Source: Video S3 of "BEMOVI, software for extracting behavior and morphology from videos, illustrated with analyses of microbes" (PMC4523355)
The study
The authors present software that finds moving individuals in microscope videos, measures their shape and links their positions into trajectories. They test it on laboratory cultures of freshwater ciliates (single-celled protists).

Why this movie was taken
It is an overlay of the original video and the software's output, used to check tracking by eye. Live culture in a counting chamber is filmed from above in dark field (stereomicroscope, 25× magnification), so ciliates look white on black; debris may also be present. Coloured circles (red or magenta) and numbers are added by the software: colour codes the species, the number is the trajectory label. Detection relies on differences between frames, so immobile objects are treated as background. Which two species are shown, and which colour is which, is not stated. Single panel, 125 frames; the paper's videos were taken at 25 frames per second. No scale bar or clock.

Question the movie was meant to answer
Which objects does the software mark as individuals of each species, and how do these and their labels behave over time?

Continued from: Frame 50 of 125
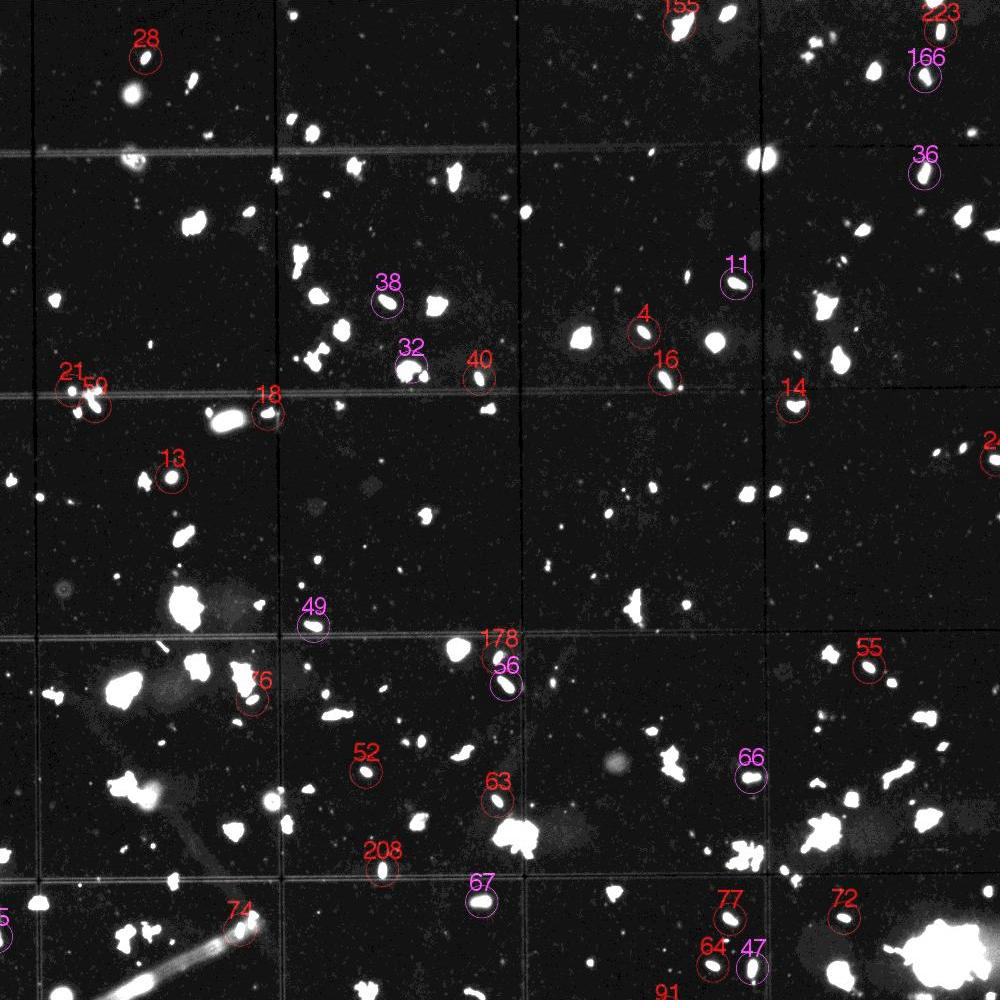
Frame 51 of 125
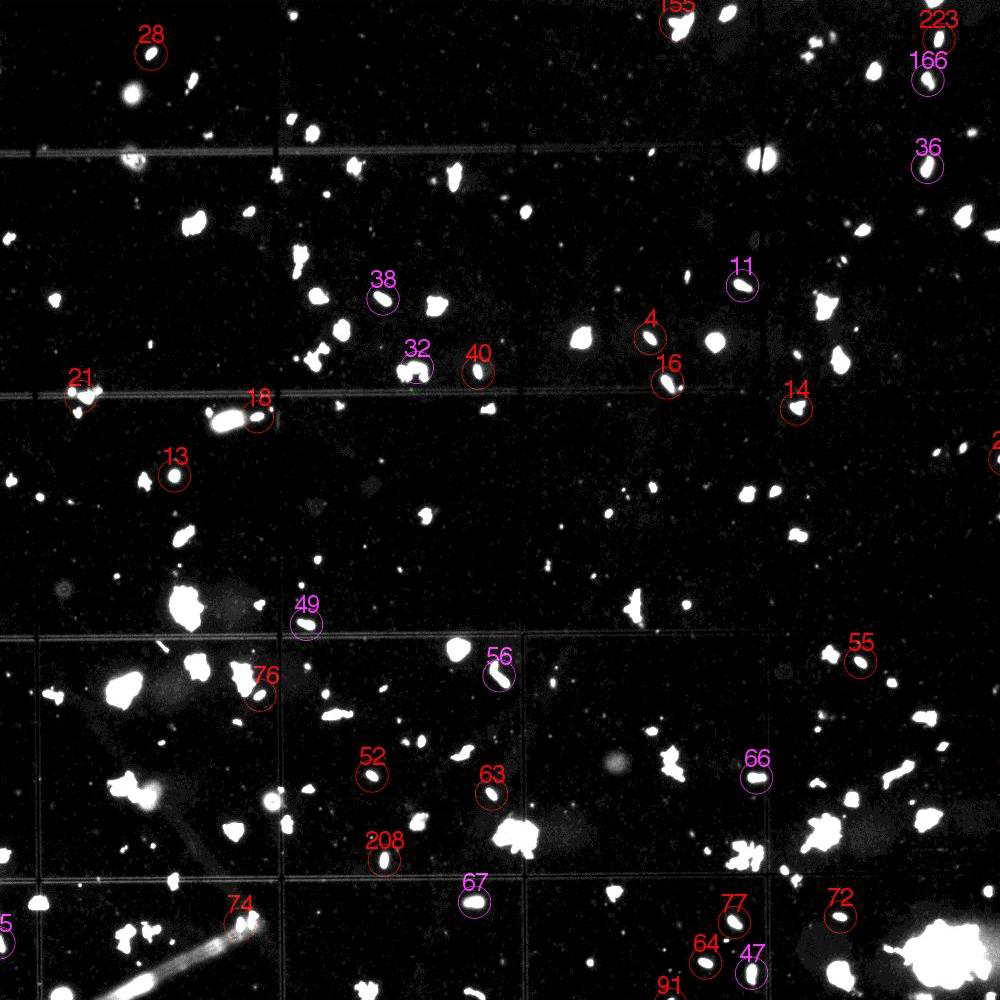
Two swimmers of different species run into each other's path: 56, of the larger species, advances while the smaller 178 comes the opposite way along its own axis. Their bodies join into one bent outline labelled only 56. Contact or crossing at different depths would look the same, and 0.04 s is too short to show a response. Lost label 178 therefore does not mean that cell stopped or was eaten; 63 and 67 merged similarly and later separated.

Cell 59 probably swims further into the small clump beside 21. Its label disappears and 21's marker jumps onto the merged outline, so 21 may no longer mark the same cell. Cell 18 closes on the large oval body without slowing, while 176 pulls away from its clump.

Cell 13 remains round and hardly advances, consistent with swimming partly in depth. Cell 74 creeps at the fibre's end, still not clear of it.

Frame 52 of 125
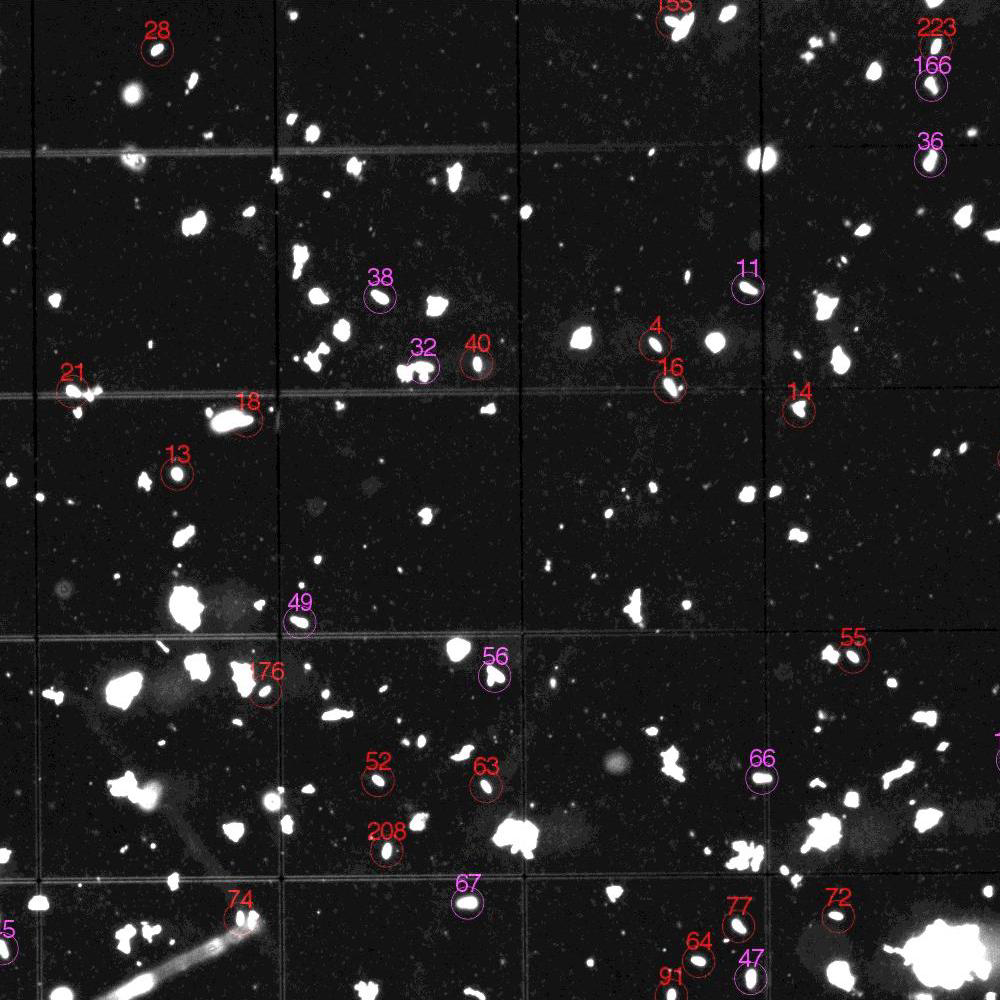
Cells 56 and 178 probably keep sliding past each other rather than stopping. In 0.04 s their bent, end-to-end outline collapses into a compact wedge with a notch. Bodies crossing at different depths would overlap and shrink this way; cells pivoting side by side on contact could look similar.

Cell 59 has probably passed across or under the small clump without stopping, and now meets 21, which was lying just beyond it. One enlarged outline, labelled 21, probably holds both cells. Cells 32 and 155 are also emerging beside stationary bodies, while 18 slides into the large oval's outline without visibly braking.

Cell 13 stays nearly round and moves little, but its axis swings by about 30 degrees, so it is probably pivoting as well as tilting. Cell 74 advances about a third of a body length at the fibre's end, so it seems to be leaving there rather than staying along the fibre.

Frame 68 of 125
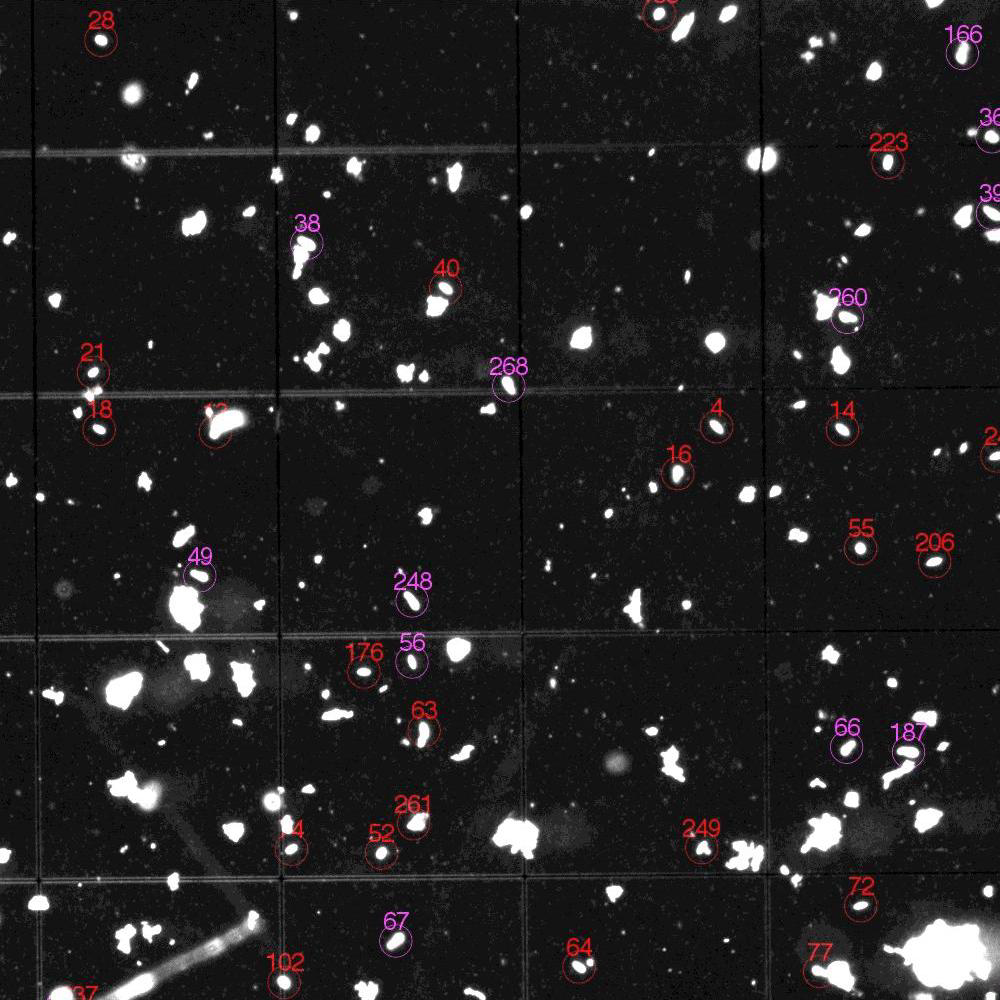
Cilia carry cells 56 and 178 past each other, and they separate within about 0.12 s. The larger 56 swims over or beside the round body and emerges as 248. The smaller 178 continues its own way as 241, so neither was engulfed or held.

It then meets 63 and 208 head-on, and labels probably swap each time: the cells continue on course, with old 63 now labelled 56, old 208 labelled 63, and old 178 labelled 261 at a clump. Label 56 therefore now likely marks a cell of the smaller species. Two larger cells, 36 and 166, cross in the same way and also exchange numbers.

Clumps still act mainly as obstacles: 18 emerges beyond the large oval, 11 crosses its clump and continues as 260, and 74 leaves the fibre's end. Cell 32 clears its body and curves onto a new heading as 268.

Cell 59 comes free of 21 within 0.08 s and swims off as 243. Cell 21, its number restored, stays beside that clump for about half a second while its axis swings, then leaves; it could have been turning, feeding or simply obstructed.

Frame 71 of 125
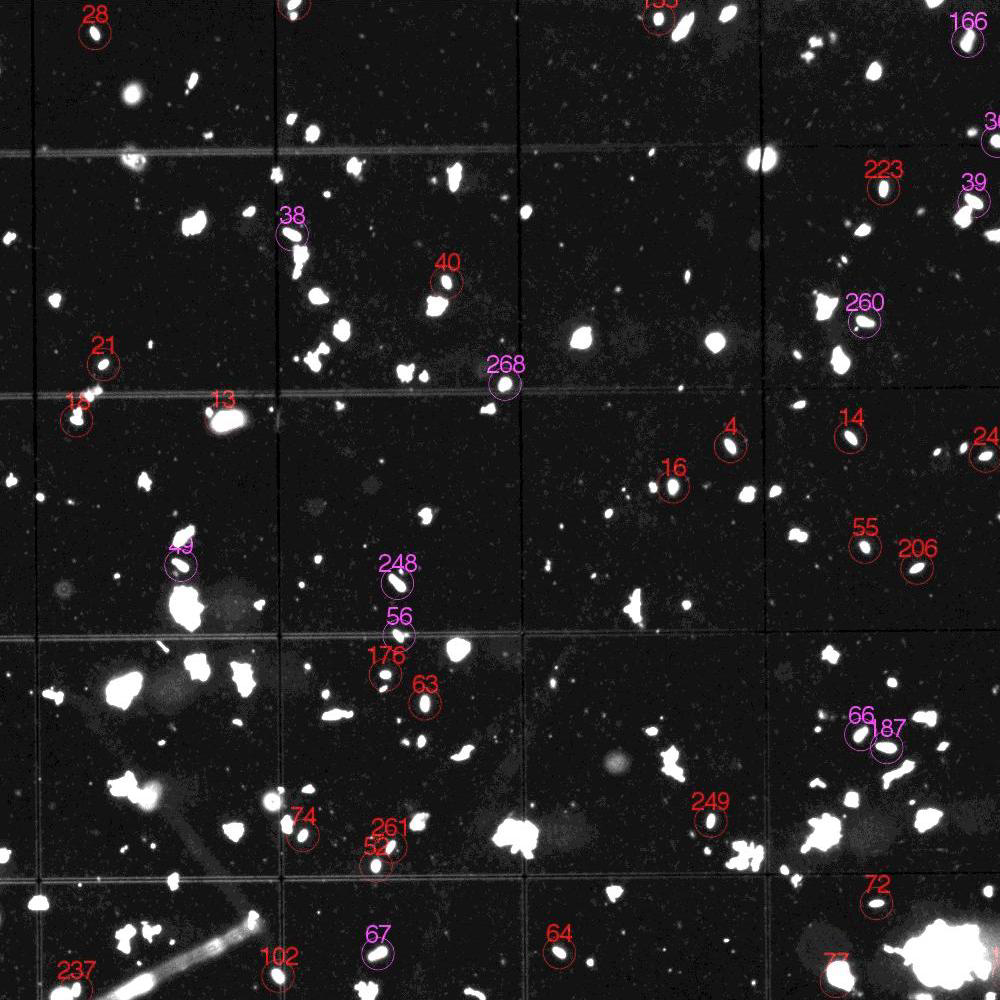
Cilia keep carrying cells away from stationary bodies, so the last contacts again look like brief passes. Old 178, now labelled 261, leaves its clump within 0.12 s and closes on 52. Cells 38 and 187 clear elongated bodies, and 63 leaves behind a small body that had lengthened its outline at frame 68. Meanwhile 18, 39 and 77 overlap new bodies, and 13 overlaps the large oval; nothing yet shows whether any will stop.

Cell 268 shortens from a long oval to nearly round and scarcely advances. It is probably tilting into depth, so a pause in this view need not mean its cilia stopped. Cell 55 does the opposite, lengthening from a round outline, and 40 swings its axis while moving little.

Cell 56 remains shorter than 248 but gains on it, which fits 56 being a relabelled cell of the smaller species. Cells 66 and 187 converge but have not yet met.

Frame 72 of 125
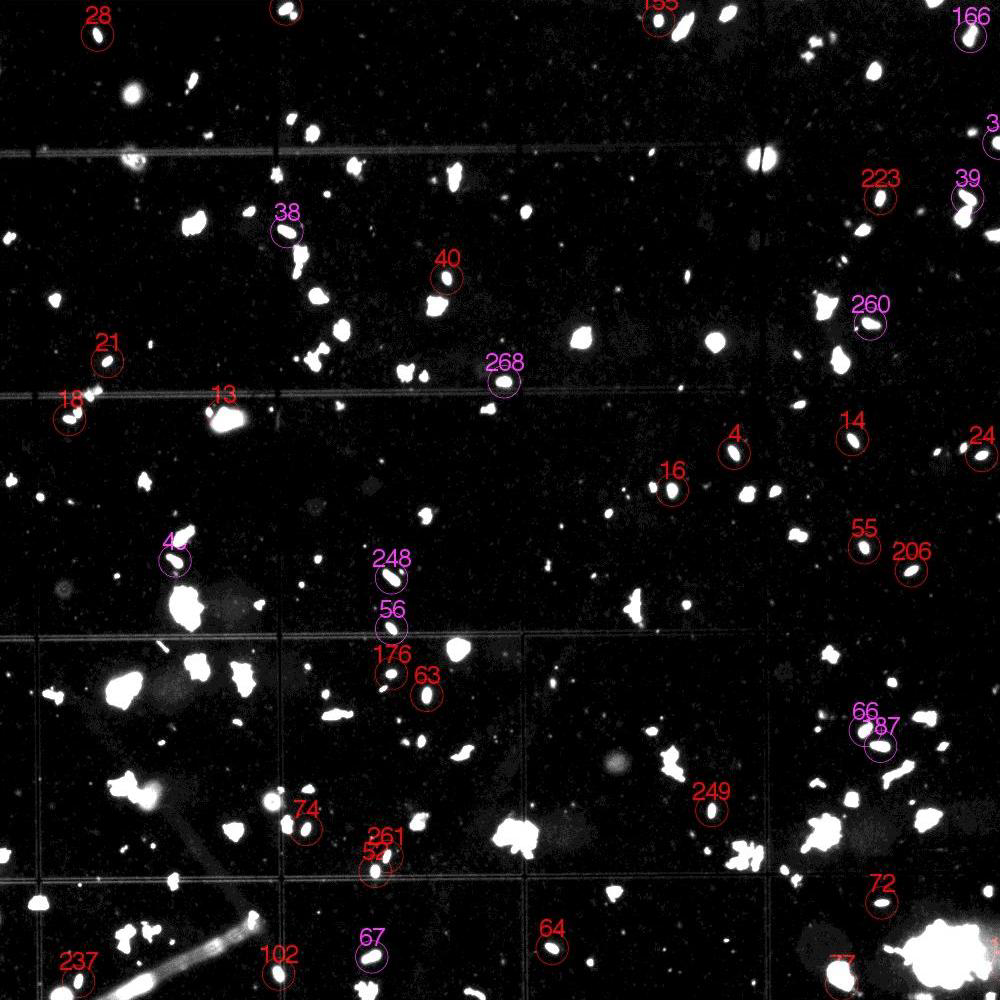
Cell 268 is probably completing a turn: after looking nearly round, it now lengthens across the view while its centre barely moves. This supports the tilt proposed earlier. It also suggests that its cilia are mainly rotating the body for now, although swimming in depth would hide some forward progress.

Most other cells keep swimming, and several more contacts end. Cell 18 slides out beyond its small body, 237 separates from its clump, and 56 clears a speck. Free of it, 56 is plainly smaller than 248, strengthening the case for a relabelled cell of the smaller species. Cell 39 shifts along its stationary neighbour, while 13 and 77 remain merged with theirs; 0.04 s cannot separate stopping from passing.

Cells 66 and 187 close further without visibly braking or turning. Cell 261 covers more ground than 52 and nearly catches it, but simple speed differences could explain that without attraction.

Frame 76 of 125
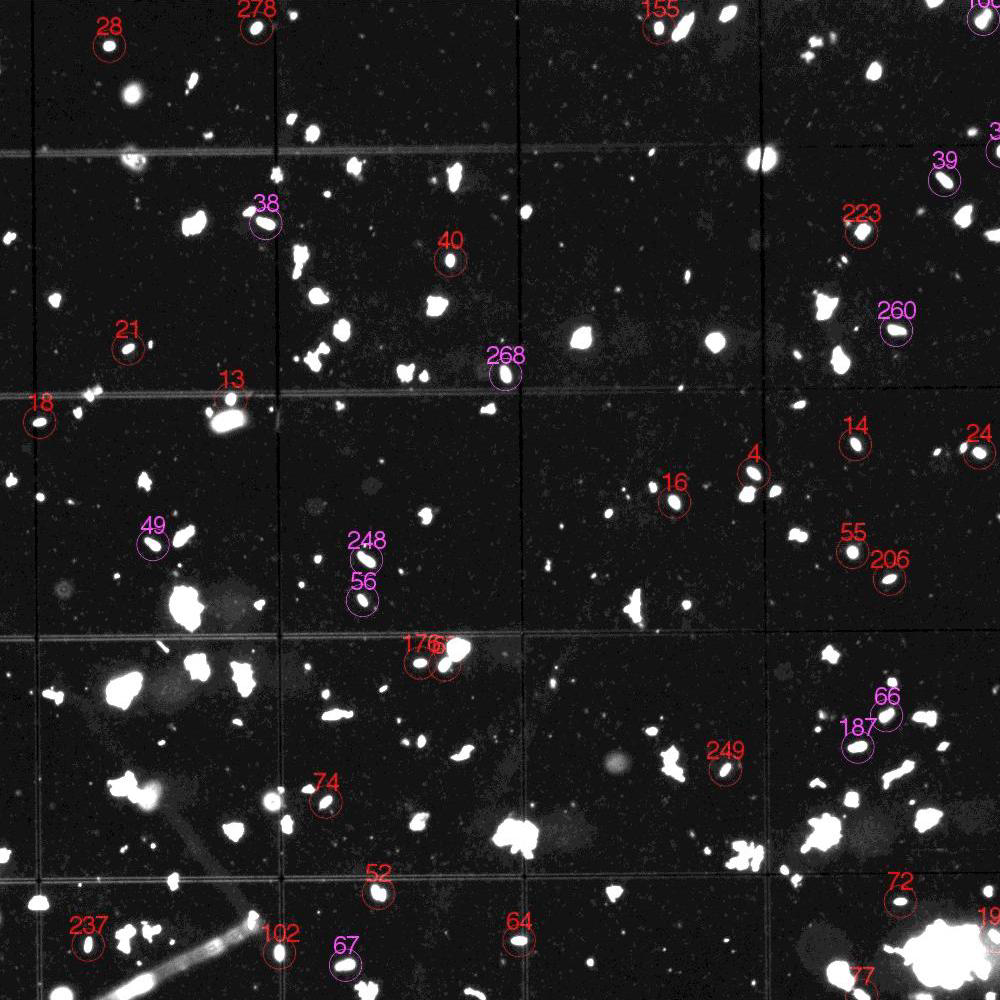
Cell 28 gives the clearest candidate so far for a ciliary reversal. After halting near frame 70, it moves back along its long axis by nearly a body length while sharply elongated, then pivots toward a new heading. In Paramecium, backing then turning is the calcium-triggered avoiding reaction (PMC8208649); here no obstacle is visible, so it could be spontaneous.

Ciliary steering also lets cells turn within a very short distance: 268 barely moves its centre in 0.16 s, yet its long axis swings by roughly 70 degrees. Cell 24 also swings its axis almost in place, although it swam fast earlier. Neither visibly backs up, so uneven ciliary drive or a tilt through depth explains these at least as well.

Cells 66 and 187 pass side by side in opposite directions and keep their courses, with no visible response even this close. Cell 261 catches 52, and the pair drifts onward as one notched outline labelled only 52; overlap or contact would look alike.

Stationary bodies still do not hold most visitors: 39 leaves its neighbour, 13 emerges beside the large oval and 77 is moving clear. Cells 63 and 223 now meet new bodies, with 176 close behind 63.

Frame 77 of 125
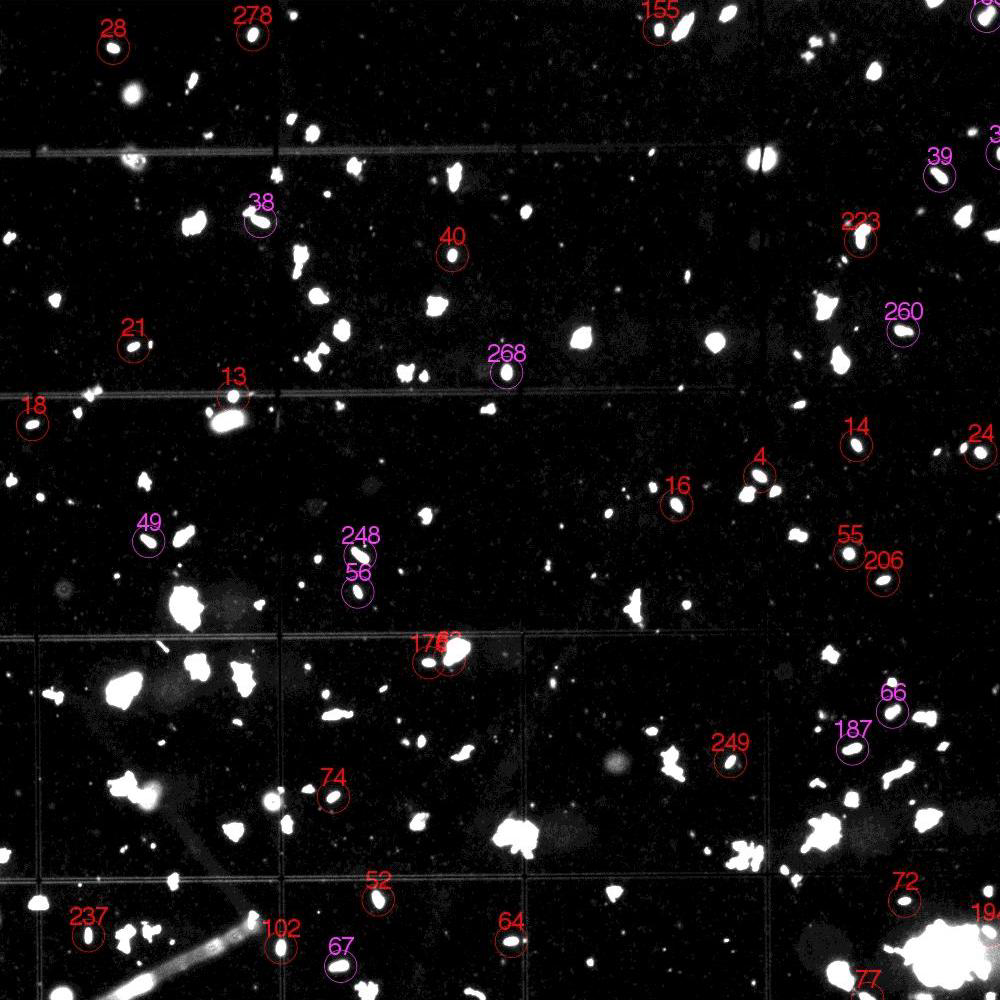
Cells 261 and 52 now overlap almost completely. Their notched joint outline has become a single smooth oval, narrower than before, while still advancing about a third of a body length in 0.04 s. Two cells pressed side by side should stay wide, so one has probably swum over or under the other at a different depth. That makes contact less likely than I left it at frame 76, though only their separation would settle it.

Cell 268 still pivots more than it travels. Its outline shortens and its axis swings further while its centre barely shifts, consistent with a turn that includes some tilt into depth. Cells 24 and 55 also hardly advance, whereas 56 keeps gaining slightly on 248.

Cell 63 pushes further into the outline of its clump, with 176 following on the same course and not slowing. Cell 223's outline lengthens along its stationary neighbour as its marker moves on, so it is probably sliding past. Cell 13 creeps away from the large oval, and 38 now touches or overlaps a small body.

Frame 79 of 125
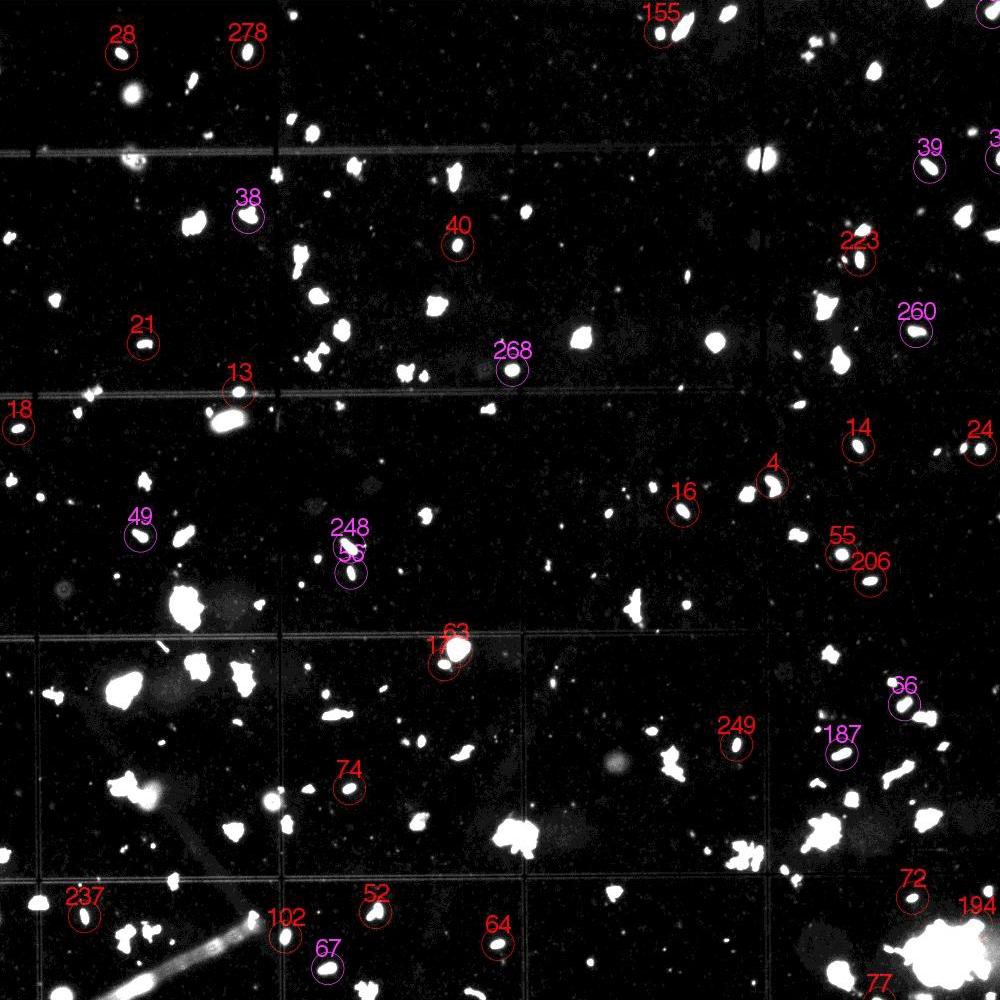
Cells 261 and 52 are probably starting to uncover each other after crossing. Their joint outline, a smooth oval at frame 77, is two-lobed again within 0.08 s while still advancing. A stack of two swimmers at different depths would split this way if their headings or speeds differ. The pair has not separated, so brief contact remains possible.

Cell 268 keeps rotating almost in place: its outline shortens to near-round, then broadens slightly across its former long axis. This fits a continuing pivot with tilt. Cell 24 also looks rounder and barely moves, so it may be tilting too.

Cell 223 clears its neighbour, confirming it slid past, and 13 lengthens as it leaves the large oval. Meanwhile 63 disappears into its clump's outline with 176 arriving behind, 4 overlaps a small body and 194 the largest aggregate; none of this shows feeding. Cell 56 closes on 248 by outpacing it, with neither visibly turning.

